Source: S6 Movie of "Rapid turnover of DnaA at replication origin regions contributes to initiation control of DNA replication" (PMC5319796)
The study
The authors use FRAP and single-molecule tracking in live, exponentially growing Bacillus subtilis and Escherichia coli to study how the initiator protein DnaA, which binds the replication origin and other chromosomal sites, behaves in the cell.

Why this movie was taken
It is the E. coli example of single-molecule tracking. The cell (MG1655 dnaA-eyfp) makes a functional DnaA-YFP sandwich fusion from the native locus; no drug treatment is mentioned. There is one fluorescence channel (YFP), shown in grey. In this method cells are illuminated continuously with laser light so that most fluorophores bleach, and the remaining single molecules are then tracked. Magenta marks in the frames are probably a tracking overlay, but the caption does not say so. Stream acquisition, 41 ms per frame, played at 25 frames/s (about real time); the file seems to show most frames twice. No clock or scale bar; the camera pixel is 100 nm, but whether the movie was resized is not stated.

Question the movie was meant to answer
How do single DnaA molecules behave over time in a living E. coli cell: do they move or stay in place, where, and for how long?

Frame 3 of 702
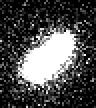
This single *E. coli* cell makes DnaA-YFP from the native dnaA locus, so the fluorescence reports the initiator itself. DnaA is an AAA+ ATPase that binds short DnaA boxes at the origin, oriC, and at many other chromosomal sites. From other work, ATP-bound DnaA assembles on oriC, melts the adjacent AT-rich DNA and recruits the DnaB helicase. Hda with the sliding clamp, and the datA locus, then promote ATP hydrolysis, which helps limit initiation to once per cycle.

A typical cell holds hundreds to a few thousand DnaA molecules, shared between origin, other chromosomal sites and a free pool. The experiment asks how long individual molecules stay bound: a DNA-bound molecule should hold nearly still over successive 41-ms exposures, whereas a freely diffusing one would blur or cross much of the cell.

At this moment most fluorophores are probably still unbleached, and the many DnaA-YFP molecules together fill the rod-shaped cell with signal from end to end. The display is saturated, so any origin focus or nucleoid enrichment would be hidden, and an even distribution cannot be inferred. No single molecule can be resolved yet; bleaching must first thin the visible population, without removing the DnaA protein itself.

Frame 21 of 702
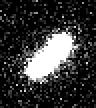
The DnaA-YFP population is starting to bleach under continuous illumination, so fewer initiator molecules are reporting, although the proteins themselves probably remain in the cell. In about 0.4 s the saturated area shrinks by roughly a third, along the flanks and at the ends, fastest in the first few exposures and more slowly after that. The cell cannot shrink that fast, and growth or division takes many minutes. The likelier reading is that the faint outer rim, where out-of-focus and spread light from the cell lands, has dropped below saturation as total YFP fell.

This loss says nothing yet about binding. Illumination covers the whole cell, so bound and freely diffusing DnaA should bleach alike, and free molecules probably redistribute along the cell within about a second, smoothing out any local loss. The interior is still saturated, so neither an origin focus nor a single molecule can be distinguished.

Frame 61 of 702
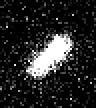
The DnaA-YFP pool keeps bleaching, and enough of it is now dark that the signal at the cell's ends is beginning to fall out of saturation. The saturated area narrows unevenly, with flicker between exposures, over an interval far too short for growth or for any meaningful loss of DnaA protein. By the end, unsaturated gaps pepper the rim and one pole in particular, while the middle of the cell along its long axis remains saturated.

A brighter middle would fit DnaA binding to the nucleoid, which usually leaves the poles relatively free of DNA. Geometry could explain it equally well, because the rounded poles and edges hold less cytoplasm in the light path, so even a uniform pool would dim there first. The polar gaps are clear only in the latest exposure, so they may partly be noise. Many emitters still overlap, and neither bound nor mobile single molecules can yet be distinguished.

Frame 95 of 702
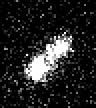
Bleaching has thinned the DnaA-YFP pool enough for its uneven distribution to show. The cell stays nearly filled at first, then over well under a second the signal resolves into two unequal clusters, one in each half, with a weaker bridge at midcell. The cluster in one half is more solid and persists through the later exposures, although its outline shifts.

This weakens my earlier suggestion of a brighter middle, since simple rod geometry would not dim midcell before the two halves. Two segregating nucleoids carrying bound DnaA could produce this pattern, as could a few surviving molecules that happen to lie in opposite halves. An existing division constriction might contribute, but one could not form this quickly.

Neither cluster can be called an origin focus: there is no DNA or oriC marker, and saturation merges several emitters, or the spread light of a few, into each lobe. Persistence in one half suggests slow exchange or binding, but individual dwell times remain unreadable.

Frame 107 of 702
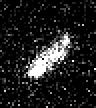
The visible DnaA-YFP molecules are redistributing within the cell on a timescale of tens of milliseconds. In about a quarter of a second, the two-lobed pattern gives way to a nearly continuous signal through midcell, then becomes patchy again except in one half. My earlier two-nucleoid or constriction reading is therefore weakened, because neither structure could come and go this fast.

Rapid exchange fits better: a free protein of this size would probably move several tenths of a micrometre during one exposure, so a few tens of mobile molecules could fill or empty midcell between exposures. Photon noise and blinking in a saturated display could mimic some of this.

The half that held the more solid cluster stays the fuller one, but its signal extends toward midcell and then draws back toward the pole. That could be a few slower or DNA-bound molecules amid mobile ones, or chance crowding. Emitters still overlap, so no dwell time can be read.

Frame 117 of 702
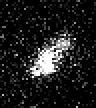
The remaining visible DnaA-YFP molecules keep rearranging along the cell, and within about 0.2 s they become concentrated in one half. A two-lobed pattern returns briefly, midcell refills in the following exposures, and then the opposite half fades to a weak, unsaturated haze. Because the two lobes reappear, binding to two nucleoid regions remains possible, but chance positions of a small, mobile population would also produce them.

The brightest cluster ends nearer midcell than it began, shifted by roughly half a micrometre if each image block is one camera pixel. From other work, chromosomal loci, including oriC, move far less than this in such a time. The cluster is therefore unlikely to be one stably bound origin assembly; more probably, different mobile molecules are crowding there in turn, perhaps alongside some bound ones.

The other half may have dimmed because molecules left, bleached or blinked. With the cluster still saturated, bound and free DnaA cannot be separated.

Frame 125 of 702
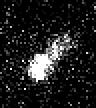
The visible DnaA-YFP molecules are still exchanging along the cell, while one half keeps most of the signal. Within about 0.16 s the half that had faded brightens again, almost out to its pole, then dims to a ragged patch nearer midcell. Bleaching is irreversible, so the brief recovery needs molecules moving in or YFP returning from a dark state. Bleaching alone therefore cannot account for the fluctuations there.

The dominant cluster moves back toward its own pole by a few tenths of a micrometre and ends more solid. Reversing its earlier shift toward midcell, this looks like random motion or turnover of its members rather than directed transport.

The same half has stayed fuller for roughly 0.6 s, long enough for freely diffusing protein to spread over much of the cell. Some molecules there are probably slowed by repeated, short-lived binding to nucleoid DNA, although chance crowding remains possible. Saturation still hides individual dwell times.

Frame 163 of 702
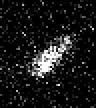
The DnaA-YFP cluster now behaves more like slowed or bound initiator than like a freely diffusing pool. For about 0.75 s its bright core stays in the same half, wandering only about 0.1–0.2 µm if each block is one camera pixel, while a weak haze fills the rest of the cell. Free DnaA should leave such a spot within a few exposures, so some molecules there are probably held on nucleoid DNA, by one long binding or repeated short ones. This tempers my earlier reading of the cluster mainly as mobile molecules crowding by chance.

About a quarter of a second in, the core shrinks by roughly half within about 0.12 s and regains most of its earlier extent only in isolated exposures, suggesting that a few emitters bleached or left. In the very last exposure the core's place dims abruptly and the brightest signal lies a few tenths of a micrometre nearer midcell. A chromosomal site could not jump that far in 41 ms, so the new patch is probably other, mobile molecules, exposed as emitters in the core went dark or left; one exposure cannot tell a real move from a blink. The haze is probably mobile DnaA, though it may include spread light.

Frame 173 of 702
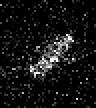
The DnaA-YFP molecules that formed the dominant cluster drop out of view, leaving weak signal spread along the whole cell. First, the bright core comes back: in the very next exposure its place is bright again, and within about 0.1 s it is centred about where it was before, to roughly 0.1 µm (if each block is one camera pixel). The dimming and apparent shift toward midcell therefore lasted a single 41-ms exposure. Molecules held at one nucleoid site that briefly went dark, while mobile ones showed up beside them, fit this better than a cluster travelling away and back; a very short release and rebinding remains possible.

The core then fades markedly within two exposures. Its half of the cell loses about 40% of its signal in roughly 80 ms, while the other half does not change. So abrupt a loss fits one or a few emitters bleaching or entering a dark state. Release into rapid diffusion is also possible, but no rise elsewhere supports it. The cluster's lifetime therefore cannot be read as a DNA-binding time. The remaining haze is probably mobile DnaA; the small patch near midcell, seen only at the end, may be noise.

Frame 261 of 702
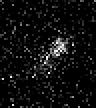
The few visible DnaA-YFP molecules now show both behaviours at once: some spread through the cell while another is held in place, over about 1.8 s. From the haze, a loose spot appears near midcell, then for about 0.25 s strong signal fills one half, with a core that shifts between exposures. A compact spot shows briefly in the opposite half, and a core returns in the first half for about two exposures before everything fades for some 0.4 s.

A spot then switches on in one exposure and stays in the first half, close to where the core had been, for eight successive exposures, about 0.33 s. Its centre scatters by only 0.02–0.03 µm in each direction (one block per camera pixel), while looser signal in the opposite half keeps changing shape and place. Free DnaA would leave within one or two exposures, so this molecule, or small group, was probably bound to nucleoid DNA.

The spot disappears between two exposures, through bleaching, blinking or release, and a broader, mottled patch in the opposite half, which fits mobile molecules blurred during an exposure, is left. Because signal rebounds, permanent bleaching of most emitters, suggested by the last fade, looks less likely; dark states, rapid dispersal or movement out of focus fit better. The 0.33 s is only a visible time, and no origin is marked.

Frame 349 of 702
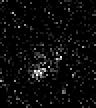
A DnaA-YFP molecule, or a few together, is now held at one place for about half a second, while others move through the rest of the cell. The mottled patch in one half first gives way to weak scattered signal. Then, within one exposure, a tight, saturated spot appears in the other half. It stays for twelve successive exposures, its centre scattering by only 0.02–0.03 µm in each direction (one block per camera pixel), as still as the immobile DnaA example this study shows in B. subtilis. Meanwhile a second, dimmer signal appears near midcell, in the opposite half and beside the spot in different exposures.

Stillness this strict needs attachment to something slow, most probably nucleoid DNA. The place lies within about 0.1 µm of the spot held earlier in the same half, so both may have occupied one chromosomal region, although no origin is marked. Another tracking study inferred bound periods averaging only about 16 ms (PMC12371093), so this would be a rare long stay, repeated rebinding at one place, or a more stable complex.

The spot vanishes between two exposures, through bleaching, blinking or release, so half a second is only a visible time. Afterwards loose clusters change place from exposure to exposure over about 0.7 s, and a compact spot shown for one exposure is followed by a looser cluster some 0.5 µm away, as expected of mobile molecules.

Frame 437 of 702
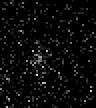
The visible DnaA-YFP molecules spend most of this interval, about 1.8 s, moving or dispersed, and none is held in place as the earlier spots were. The loose cluster in the usual half fades within about 0.1 s; a patch then shows at midcell, and one exposure later a compact spot lies back in the usual half, some 0.4–0.5 µm from the starting cluster (one block per camera pixel), before it too breaks up. Later a weak cluster returns to that half for about two exposures, and a small spot follows in the opposite half for one. Such brief, separated sightings fit DnaA diffusing across the cell and showing sharply only when it slows for part of a 41-ms exposure.

Faint scatter, only partly above noise, then lasts for nearly a second. At the end, a dimmer cluster gathers in the usual half, roughly 0.7 µm from the starting one and closer to the cell's side. Transient binding at different nucleoid sites, or a molecule caught passing through, fits these scattered positions better than return to one site. The partial recovery shows that some YFP remains active, but generally weaker signal suggests fewer emitters. With gaps between clusters, no molecule's identity or dwell time can be followed.

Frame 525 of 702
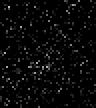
The visible DnaA-YFP pool is now nearly exhausted, and what remains looks dispersed rather than held in place. The loose cluster near the cell's side is gone within about 0.25 s, replaced by an uneven band along the long axis, stronger from midcell into the opposite half. A cluster this short-lived fits a molecule passing through or a brief nucleoid contact better than stable binding. The band fits DnaA diffusing within each 41-ms exposure, although several emitters could together produce it.

Over the next second or so the band thins to scattered signal that at times barely exceeds the noise outside the cell. A weak, loose patch returns in the usual half late on, then breaks up again, and is too faint to count confidently as a binding event.

The decline probably reflects bleaching or dark states, not loss of DnaA. Fast-moving molecules spread their photons thinly, so some may still be present yet undetected. The lack of a compact spot in these exposures therefore does not show that binding has stopped.

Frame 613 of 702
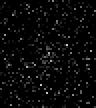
DnaA-YFP molecules now become visible one at a time, and they show both holding and moving, the clearest near-single-molecule behaviour so far. After about 0.55 s of faint scatter, a spot appears just beyond midcell for two exposures. In the next exposure a spot lies about 0.8 µm away in the usual half (one block per camera pixel), where it stays for seven exposures, about 0.3 s, its centre shifting only about 0.1 µm. My note that the visible pool was nearly exhausted was therefore too strong; these emitters had probably been dark, out of focus or blurred.

The spot then vanishes in one exposure. After roughly 0.3 s with no compact spot, one appears beyond midcell, shifts about half a micrometre toward the usual half in a single exposure, stays within about 0.1 µm for three exposures and is gone. The coloured marks, probably the tracking overlay, treat these as three separate tracks, so one molecule or several could be involved.

The large shifts are too fast for a chromosomal site, while the 0.3-s stay is too still for free DnaA. Nucleoid binding lasting a few exposures or more, separated by fast diffusion, fits both. Bleaching, blinking or release could end each sighting; the faint, loose patch left at the end could be mobile DnaA.

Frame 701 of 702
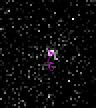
A DnaA-YFP molecule, or a few linked in turn, now roams through about half of the cell without being held at one site. A spot appears beyond midcell and is about 0.8 µm away in the next exposure. For the following 0.45 s it wanders around midcell, doubling back over some 0.7 µm, then jumps about 0.8 µm into the opposite half within one exposure and wanders there for 0.2–0.25 s (one block per camera pixel). The whole probable track lasts 18 exposures, about 0.74 s, and spans roughly 1.2 µm.

Its typical step is 0.2–0.3 µm per exposure, corresponding very roughly to 0.7 µm² per second because the overlay partly hides the spot. Another study found cell averages of about 0.5–0.8 µm² per second for E. coli DnaA, against about 2.6 for the free protein (PMC12371093). Repeated, brief nucleoid contacts interrupting free diffusion fit this slow, uneven roaming, although the large jumps could also be different molecules wrongly linked.

The spot dims, is seen again nearby for two exposures under a new mark, and vanishes into near-background scatter through bleaching, blinking or release. About half a second later a compact spot flashes near midcell for one exposure, and another is marked there over the last three. Whether these are the same molecule is unknown, so visible lifetimes are not binding times, and oriC remains unidentified.

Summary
DnaA binds DnaA boxes at oriC and elsewhere on the chromosome; other work shows that ATP-DnaA opens the origin and helps load DnaB. The file shows each 41-ms exposure twice, so it covers about 14 s. This cell's DnaA-YFP pool first saturates the whole rod. Bleaching (about 0–1.9 s) then thins the visible pool without removing the protein, and uneven, shifting clusters emerge.

From 1.9 to 2.5 s, signal fills and leaves midcell within tens of milliseconds, faster than nucleoids can rearrange, so many molecules are probably mobile. From 2.5 to 3.5 s a core lingers in one half, apart from a single-exposure interruption, and then fades.

From 3.5 to 10.7 s, dispersed haze alternates with spots. Two spots are strikingly still: one for 0.33 s near 5 s (frames 239–253) and one for 0.5 s near 6.2 s (frames 293–315), while other signal moves elsewhere. From about 11.3 s, sparse spots carry probable tracking marks. One holds for 0.3 s (frames 557–569); a later track roams over half the cell for 0.74 s (frames 623–657).

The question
The movie answers partly: DnaA shows both behaviours. Some molecules stay in place, scattering by only 0.02–0.03 µm (one block per camera pixel) for up to twelve exposures, as still as this study's immobile example in B. subtilis. Others move tenths of a micrometre, occasionally about 0.8 µm, between exposures, or blur into haze. Binding to the nucleoid between bouts of diffusion fits best.

Location is resolved only within the cell outline, since neither DNA nor oriC is marked. Visible stays last about 0.3–0.5 s, but each ends abruptly, so bleaching or blinking may cut them short and repeated rebinding may lengthen them; they are not binding times. Frames 3–173 contain overlapping emitters. Frames 239–253 and 293–315 and the marked spots from 553 are the closest to single-molecule evidence, from one cell.

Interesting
1. One half of the cell keeps more DnaA signal at about 2.2–3.3 s (frames 107–163), and the two stillest spots lie in that half. It could hold more accessible DNA or binding sites, or crowding may be chance; another movie of this study is captioned as DnaA oscillating in E. coli, so the balance might also change slowly. Confidence is low: later spots also appear near midcell and in the other half. Test many cells with nucleoid and oriC markers, comparing maps with simulated random positions.

2. The late molecule covers about 1.2 µm in 0.74 s, with local wandering broken by large jumps (frames 623–657). This could mean brief nucleoid contacts interrupting diffusion, or different molecules linked together. Confidence is moderate that DnaA here is mobile, low for the cause of its slowing. Test a DnaA DNA-binding mutant and free YFP, using shorter, stroboscopic exposures.

3. The still spots of frames 239–253 and 293–315 lie within about 0.1 µm of each other, after a gap of about 0.8 s. This may be one bound molecule that blinked, or successive visitors to one chromosomal region. Confidence is high that each spot is immobile, low that they share a site. Test blinking in fixed cells, then track HaloTag-DnaA with a stable dye beside an oriC marker, varying the interval between exposures to separate bleaching from release.

